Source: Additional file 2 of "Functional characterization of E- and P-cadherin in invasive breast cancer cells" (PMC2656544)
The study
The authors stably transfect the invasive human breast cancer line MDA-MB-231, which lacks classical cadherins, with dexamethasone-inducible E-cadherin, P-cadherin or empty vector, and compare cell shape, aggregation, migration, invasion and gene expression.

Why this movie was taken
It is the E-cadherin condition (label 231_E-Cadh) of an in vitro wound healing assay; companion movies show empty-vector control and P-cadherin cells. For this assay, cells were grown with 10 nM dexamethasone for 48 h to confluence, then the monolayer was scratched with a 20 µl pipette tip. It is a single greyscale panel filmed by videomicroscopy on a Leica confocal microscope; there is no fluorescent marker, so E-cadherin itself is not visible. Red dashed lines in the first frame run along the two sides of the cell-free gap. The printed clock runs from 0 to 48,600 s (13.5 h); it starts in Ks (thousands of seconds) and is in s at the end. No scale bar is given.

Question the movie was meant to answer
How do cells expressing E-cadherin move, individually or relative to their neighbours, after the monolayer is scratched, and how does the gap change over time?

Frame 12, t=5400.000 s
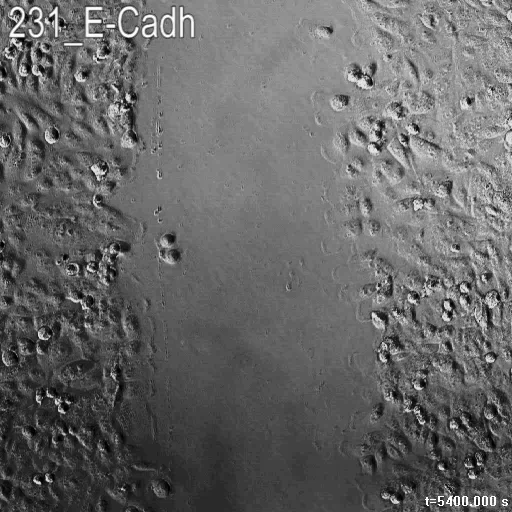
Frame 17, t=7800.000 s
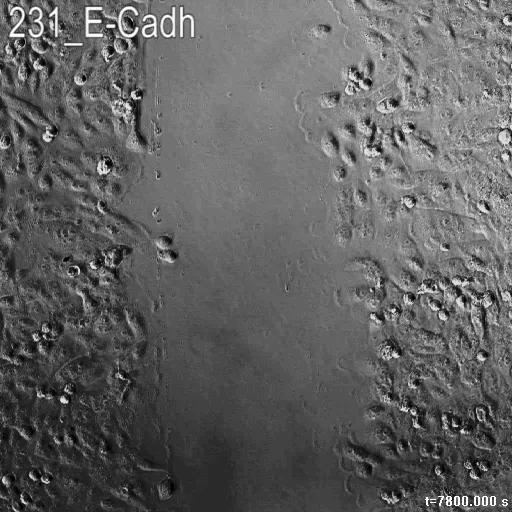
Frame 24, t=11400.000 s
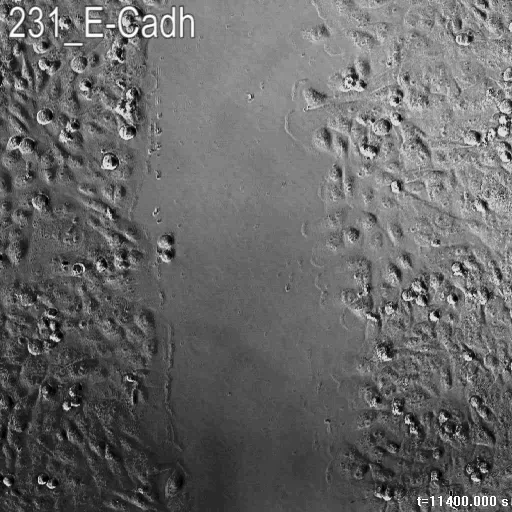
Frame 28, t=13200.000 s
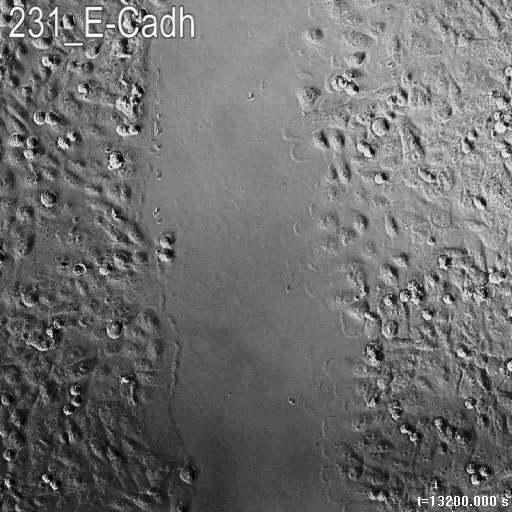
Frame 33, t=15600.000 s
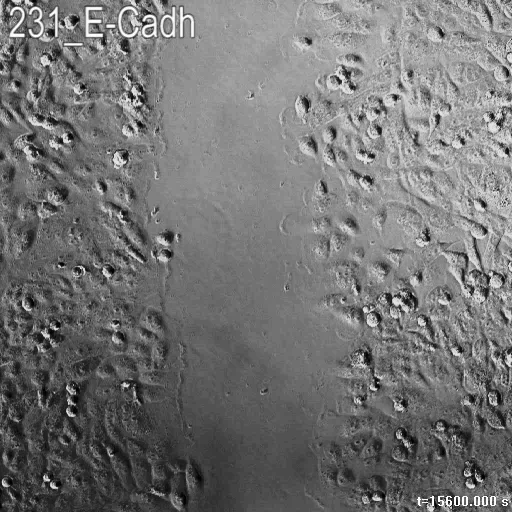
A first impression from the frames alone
A bull's-eye cell with an outer ring and inner core persists for about 11 h and slowly fades: possible cell-in-cell (entosis). Seen: a small, nearly stationary cell shows a bright ring around a distinct core (clearest at about 7800 s and 18600-33000 s). It neither divides nor flattens. Its ring weakens after about 39000 s, leaving a low bump at the end. The notes do not describe it. Known: entosis depends on cadherin junctions and actomyosin, and cadherin re-expression in cadherin-deficient breast cancer cells has been reported to induce it. Inference: an internalised cell is being held and slowly degraded inside a neighbour. That would be a consequence of E-cadherin the background does not consider. A corpse or a vacuolated round cell could look the same in this contrast.

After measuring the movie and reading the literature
A cell possibly swallowed by its neighbour
In a wounded sheet of breast cancer cells made to express E-cadherin, one small round body sits for hours inside what looks like a pocket of another cell until the pocket's outline disappears; two similar bodies were found in the one P-cadherin movie and none was recognised in the one control movie, but no membrane or swallowing step could be seen.

What could not be tested comes first. No movie has a membrane dye or z-stack, entry was filmed in 0 of 3 bodies, and there is one field per condition. Enclosure is therefore inferred, and cadherin as the cause is untested.

MDA-MB-231 cells lack classical cadherins; the source paper restores E- or P-cadherin and films wound closure. The first reader noticed one bull's-eye body in the E-cadherin sheet and proposed cell-in-cell.

The body is real. It is present from frame 1 and is followed through 82 unique images, 13.5 h. For about 7 h it is a dark granular core in a bright ring about 5.5 px in radius. From about 7.3 h the core lies against one side of a larger outline, leaving a crescent; by about 9.5 h the crescent has gone, and a remnant stays beside a nucleus-like bump. Ring contrast falls from 90-103 to 68 grey levels. This would fit a vacuole collapsing around a dead cell.

Several measurements are weak or contrary. Single-frame ring score overlaps random sites. The site leads the ring search only narrowly, and an ordinary control cell scores close to it. The late 3 px radius is the limit of the search. The body moved (+24,-14) px while its surroundings moved (+13.5,-9), correlated in x (0.78) but poorly in y (0.31), so something loosely lying on the sheet is not excluded.

The P-cadherin movie has two clearer bodies. One fills its ring, condenses, and ends off-centre in a clear oval. The other sits in a clear vacuole that shrinks away. In the control I recognised none. Over all three, contours separate in 3 of 3, the outer one is lost in 2 of 3, and condensation is seen in 1 of 3. Counts of 1, 2 and 0 bodies cannot show a difference between conditions.

The order of changes resembles staged entosis in attached MCF7 and A431 cells. I put internalisation at about 0.65 and entosis at about 0.45; engulfment of an already dead cell is a leading rival.

The paper does not mention such bodies in the text searched or Figures 1-3. The biology is known: PMC4648412 states that E- or P-cadherin re-expression in MDA-MB-231 is sufficient for entotic structures. What is left as new is three unreported candidates with timing in an attached wounded sheet. Two-dye mixing with z-stacks, counted across vectors with and without dexamethasone or ROCK inhibitor, would decide.

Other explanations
1) Dead cell engulfed by a neighbour: about 0.2. For: much floating debris; in the main movie the body is already formed at frame 1. Against: in 1 of 3 bodies it first looks like a round intact cell and condenses later, though that does not prove it was alive. 2) Corpse or debris on or wedged in the sheet, ring an optical edge: about 0.2. For: weak single-frame ring score, relief shading, and a net shift larger than the surroundings. Against: two outlines part and the outer alone disappears; partial co-movement in x. 3) One cell with a giant vacuole: about 0.13. For: P-cadherin body 2 is a dense mass beside a clear vacuole. Against: in P-cadherin body 1 the core is fully surrounded, then off-centre. 4) Compression, duplicates or focus: <0.02; it lasts 82 unique frames.

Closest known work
PMC4648412 (opened, passages), the nearest: states that MDA-MB-231 and other breast lines lacking E- and P-cadherin were defective in cell-in-cell formation and that re-expressing either was sufficient to induce entotic structures (its ref. 9). Same line, same two cadherins; there an experiment on cell-in-cell formation, here incidental bodies in an attached wounded sheet. The primary paper (Sun et al. 2014, 'Induction of entosis by epithelial cadherin expression') did not come up as a readable record and was not opened. PMC10907354 (opened, passages): review citing Wang et al. 2020 for ectopic E-cadherin inducing entosis in MDA-MB-231. PMC5624876 (opened, passages): staged entosis by time-lapse in attached MCF7 and A431; 9 of 13 inner cells degraded, 4 escaped. PMC7822940 (listing only): pH in entotic vacuoles. Left as new: three unreported candidate bodies, with timing, in this 2009 dataset; no new mechanism.

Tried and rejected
Ring search as a counter across conditions: rejected, since contrast and focus differ between movies, ordinary round cells score nearly as high, and P-cadherin body 2 is listed only late, probably as its remnant (score 0.35); used only to pick candidates. Single-frame ring fitting for significance: overlaps the null. Late ring radius as a size: at the search limit. Control body x54,y355 topped the control list and was followed: thick middle of a whole cell with no clear space, not counted. Control granular round cell x171,y119: no separate vacuole seen. P-cadherin clock: not readable in the crop tried, so its timings are in frames.

